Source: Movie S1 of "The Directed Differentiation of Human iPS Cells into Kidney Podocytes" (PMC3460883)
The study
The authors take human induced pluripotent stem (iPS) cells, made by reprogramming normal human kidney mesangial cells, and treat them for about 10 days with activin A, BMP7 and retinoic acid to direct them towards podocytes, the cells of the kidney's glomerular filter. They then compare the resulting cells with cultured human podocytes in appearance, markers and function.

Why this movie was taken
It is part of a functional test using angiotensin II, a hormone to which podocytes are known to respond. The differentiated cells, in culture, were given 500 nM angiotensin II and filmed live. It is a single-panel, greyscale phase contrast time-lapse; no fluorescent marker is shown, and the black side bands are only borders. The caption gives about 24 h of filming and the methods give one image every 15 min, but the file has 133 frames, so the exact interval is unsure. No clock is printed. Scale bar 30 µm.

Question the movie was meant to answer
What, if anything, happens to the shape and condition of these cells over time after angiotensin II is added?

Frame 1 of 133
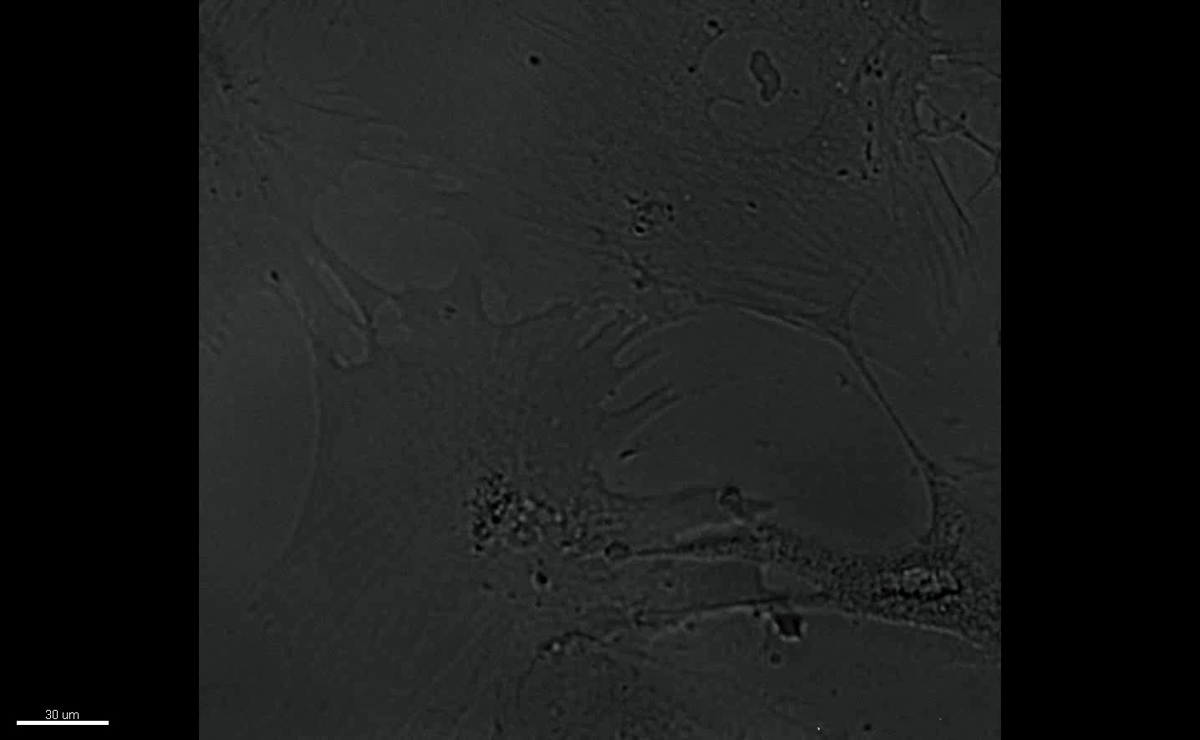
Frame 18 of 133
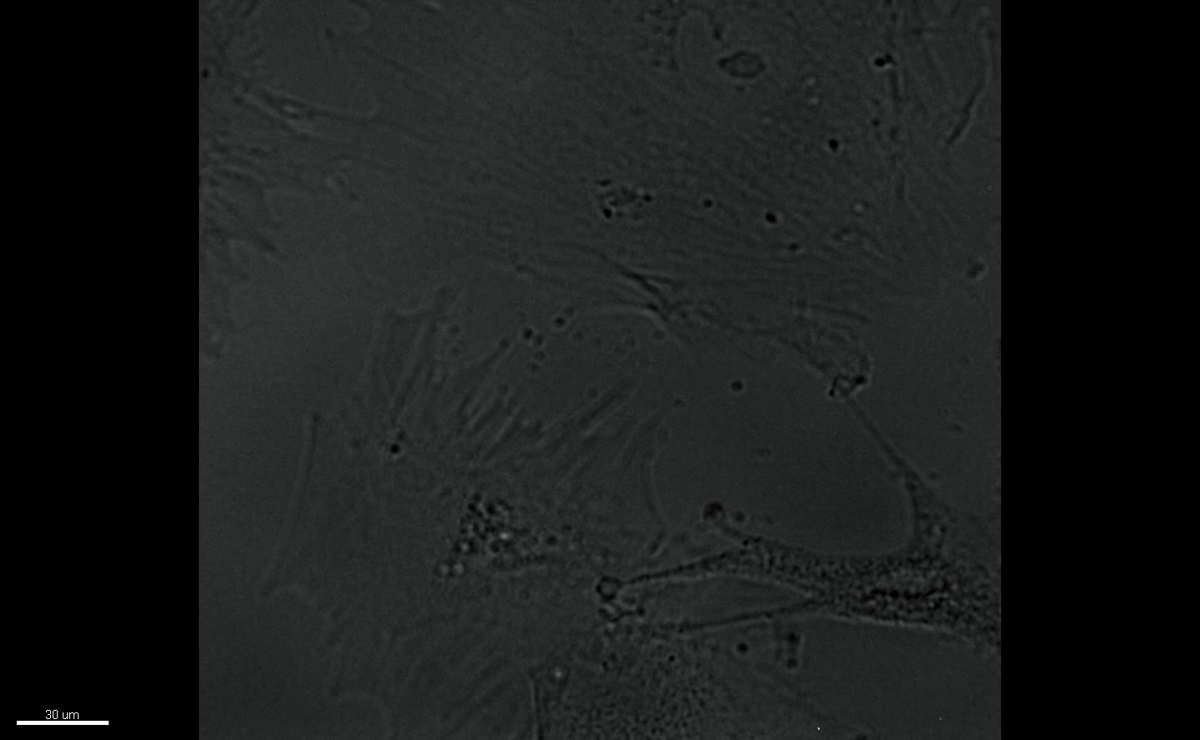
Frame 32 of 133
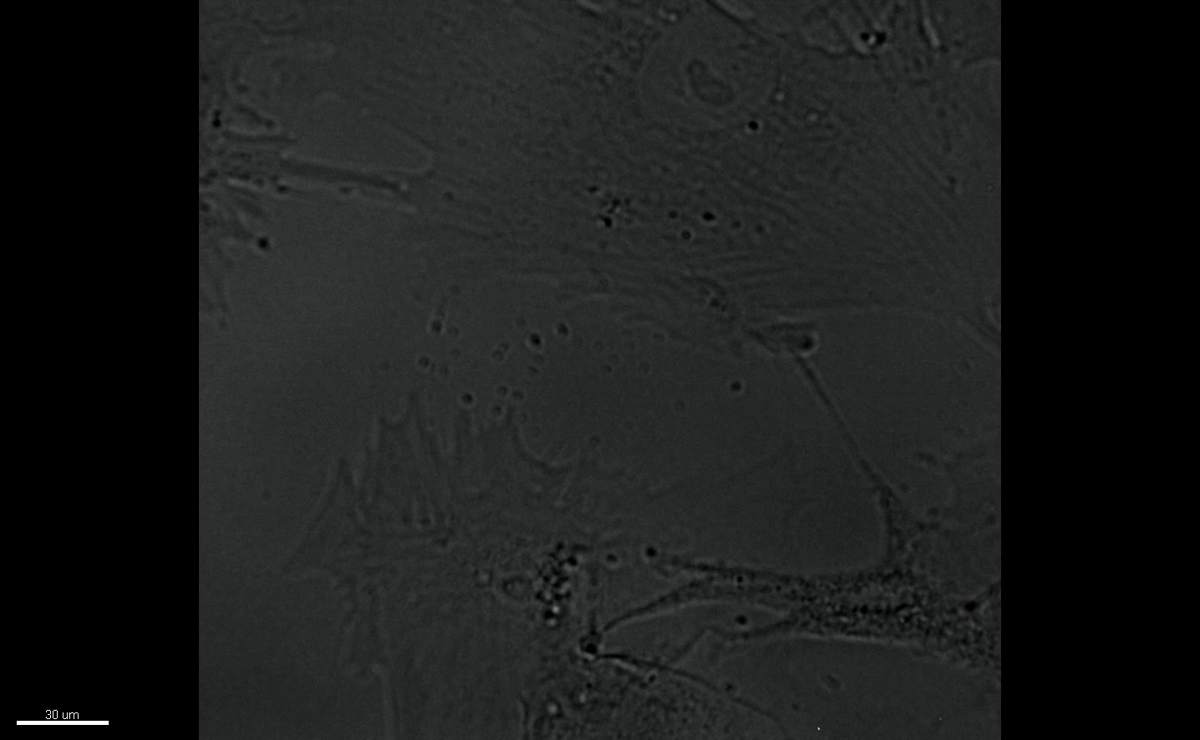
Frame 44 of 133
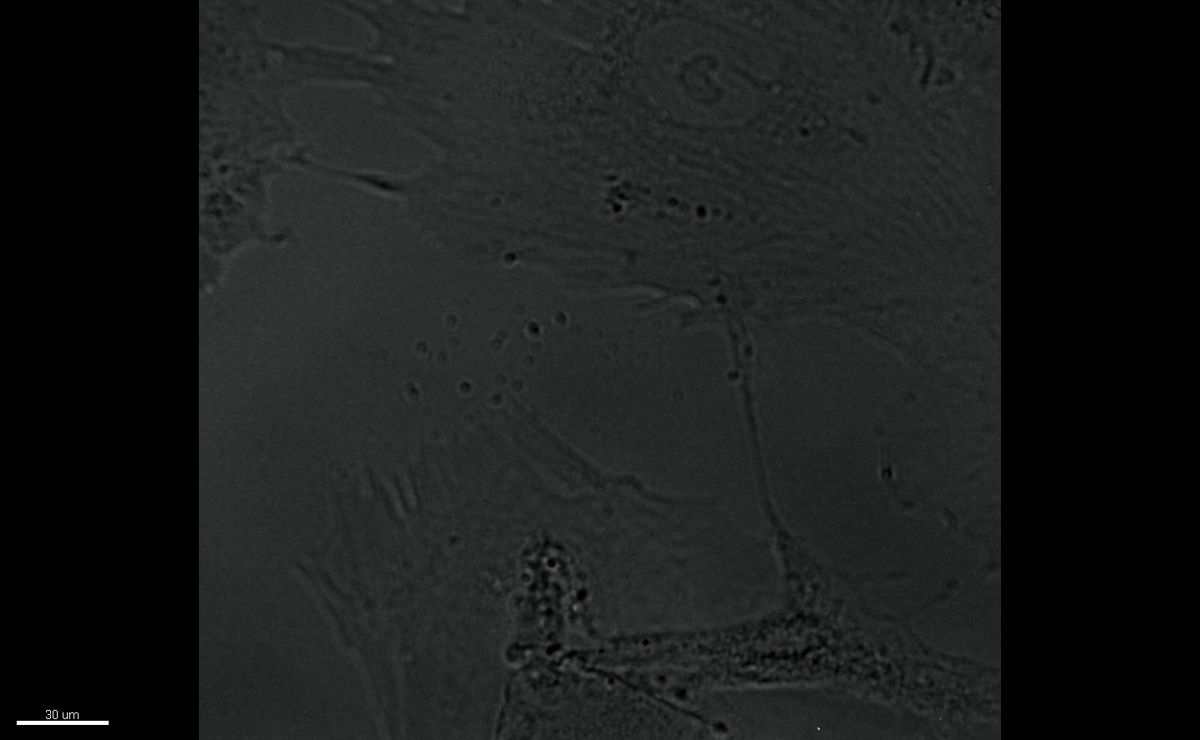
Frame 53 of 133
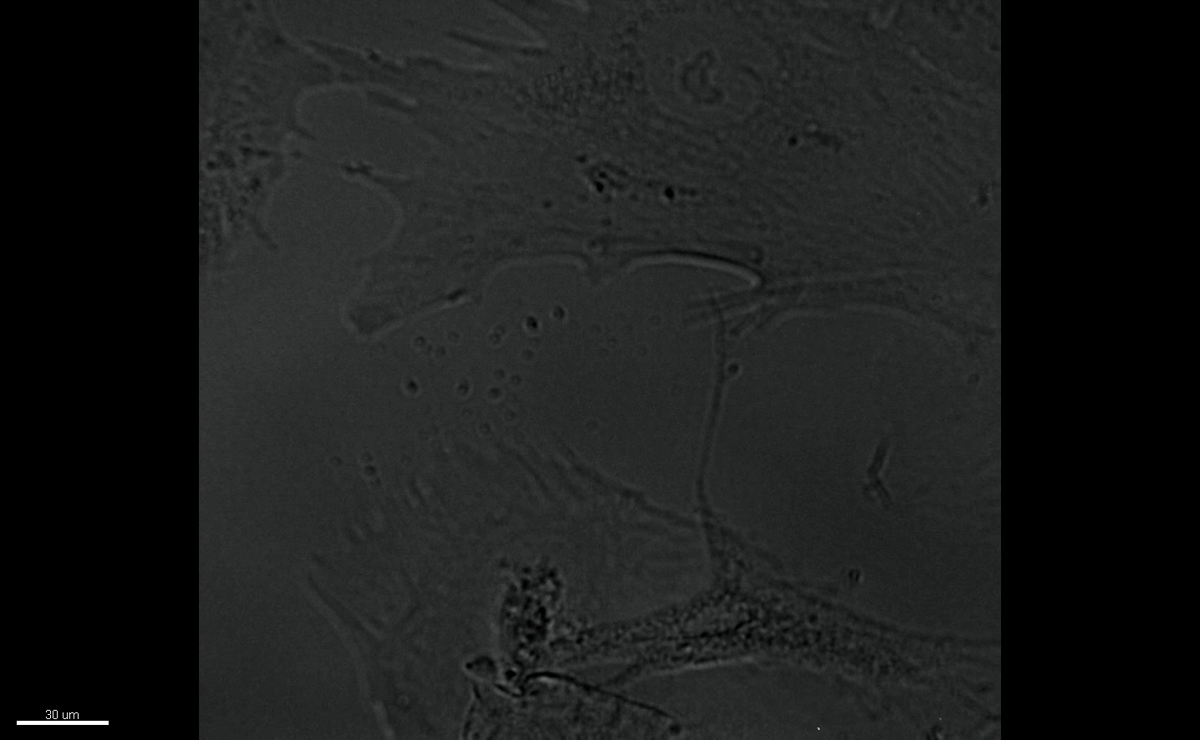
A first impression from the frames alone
Granules consolidate in two separate cells during the first half of the film. Seen: the upper cell's granules begin as a loose scatter, string out around frames 32-46, and form one compact dark body from about frame 63 that persists to the end. The central cell's granules go from scatter to rounded cluster (23-27), to column (31-46), to ball (57-99). The notes follow the two separately; their similar timing is the new point. Known: lysosomes and late endosomes can cluster near the nucleus under stress, autophagy or altered microtubule transport. Inference: a shared cue, possibly the hormone or culture stress, could drive both. Two cells cannot exclude coincidence.

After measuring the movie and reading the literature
Granules gather differently in two neighbouring cells
In one filmed cell, a few dark specks drift up to a clump that was already there, while in a second cell a granule patch balls up and swells; the two do not change in step, and there is no untreated film to test whether the hormone matters.

What cannot be tested comes first: no untreated movie, no label and only two cells, so neither a hormone effect nor organelle identity can be settled. The shape changes the reader listed are largely real, but "consolidation in both cells" holds for 1 of 2, and the shared timing does not survive measurement.

In the upper cell a clump is already present at frame 1. Its half-mass radius is 8.6 µm in the first ten frames, 5-6 µm at frames 11-30, about 10 µm when satellites line up beside it, and 7.6 µm at 81-101, while its textured area rises from 157 to 420 µm2. Tracking every isolated spot at frame 27, without choosing by outcome, five distinct bodies in the row beside the clump all come nearer by frame 46, but the darkest body, near the nucleus, does not: 5 of 6 conspicuous bodies. The largest is followed to 15 µm at frame 86. The clump fills into one dark body at about frames 72-84. So it grows by gathering, from one side. Transport of lysosomes or taken-up debris is the ordinary reading, but unproven; flow of cytoplasm could also carry a row together.

In the central cell the patch rounds, stretches to a column and becomes a ball as described. It contracts briefly at frames 46-57, yet overall enlarges: area 388 to 1041 µm2, radius of gyration 8.4 to 12.7 µm. The ball forms where spindle-cell tips touch it, suggesting retraction and thickening (inference). The first rounding precedes that contact, which counts against contact as the only cause. It loosens by the end.

The area half-rises are 17 frames apart (42 and 59), and 10-frame changes correlate no better than circularly shifted ones. A shared cue with different delays is not excluded. The shrink control failed at frame 8, so early radii are weak. Focus shifts come after frame 101, though local thickening may deepen the darkness.

The paper reports contraction and process shortening, not granule movement. All four figures were opened. Fig. 3A is a single time-zero image, and Fig. 1E-F shows perinuclear granules in cells where no angiotensin II is mentioned. The nearest paper opened is PMC9670204, on stress-induced lysosome clustering; phagosome transport to the nucleus is also known. What is left as new is one unlabelled, uncontrolled cell. I judge two ordinary, probably unrelated events (0.7), of low interest.

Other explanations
1. Shared cue (angiotensin II, serum-free medium, light) acting on both cells. For: both granule areas rise in the first two thirds; central patch contracts locally at 46-57 while the upper cell is gathering satellites; stress-driven lysosome clustering is known (PMC9670204). Against: half-rises 17 frames apart, changes uncorrelated beyond circular-shift chance, net expansion in the central cell, clump present at frame 1; Fig. 1E and 1F show granules around the nuclei of a day-10 iPS podocyte and an immortalised podocyte with no angiotensin II mentioned. No control movie. 0.15.
2. Focus or thickness artefact merging dots. For: halo around the upper clump at 74-84; phase contrast darkens with height. Against: the approach of bodies is positional; no large focus shift before frame 101. May explain part of the darkening and area rise. 0.1 as the main cause.
3. Central body is a cell-in-cell event, dying cell, or part of the spindle cell. For: dark-rimmed granular ball touching that cell. Against: continuous derivation from the flat cell's patch, loosening at 112-133 without fragmenting. Membrane ownership not testable. 0.05.

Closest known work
Nearest: PMC9670204 (opened, passages): acrolein or oxidative stress makes lysosomes cluster at the microtubule organising centre within hours. Same: granules gathering at one place. Differs: labelled, neuroblastoma line, controlled. Left as new: only that an unlabelled, uncontrolled angiotensin II-treated iPS podocyte shows gathering in 1 of 2 cells.
PMC5719076 (opened, passages): large phagosomes in macrophages move to the nucleus by dynein, smaller ones with pauses, at micrometres per minute. Same: dense bodies moving inward with pauses. Differs: professional phagocytes, far faster.
PMC3485219 (opened, abstract and introduction): smooth muscle cells engulf aged red cells and mature them to phagolysosomes. Differs: labelled, not podocytes.
PMC3914646 (opened, abstract passages): high basal autophagy in podocytes; no angiotensin II time-lapse in the passages read.
PMC7473899 (opened, passages): angiotensin II changes Rab3A/Rab27A/Rabphilin in podocytes; Rab27A nearer the membrane, not central.
PMC8997628 (opened, word search): no match on lysosomes or time-lapse.
PMC4090747 (abstract only): angiotensin II raises autophagosomes in smooth muscle cells.

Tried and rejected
Centroid tracking in a 60 px window for the upper clump: radius jumps as satellites enter. Fixed-window values for the central cell include the spindle cell, so hand-drawn ellipses were used; these are subjective. Raw area correlation 0.83 rejected as proof of synchrony. Shrink control failed at frame 8. Spot tracks merge after about frame 50, so arrival of the smaller bodies is not claimed. Tracker loses the main satellite at frame 2. Frames after 101 not used for contrast. Searches for angiotensin II with lysosome clustering, autophagy or debris uptake in podocytes gave no direct match. Not runnable: untreated comparison, AT1 block, organelle labels, larger cell sample.

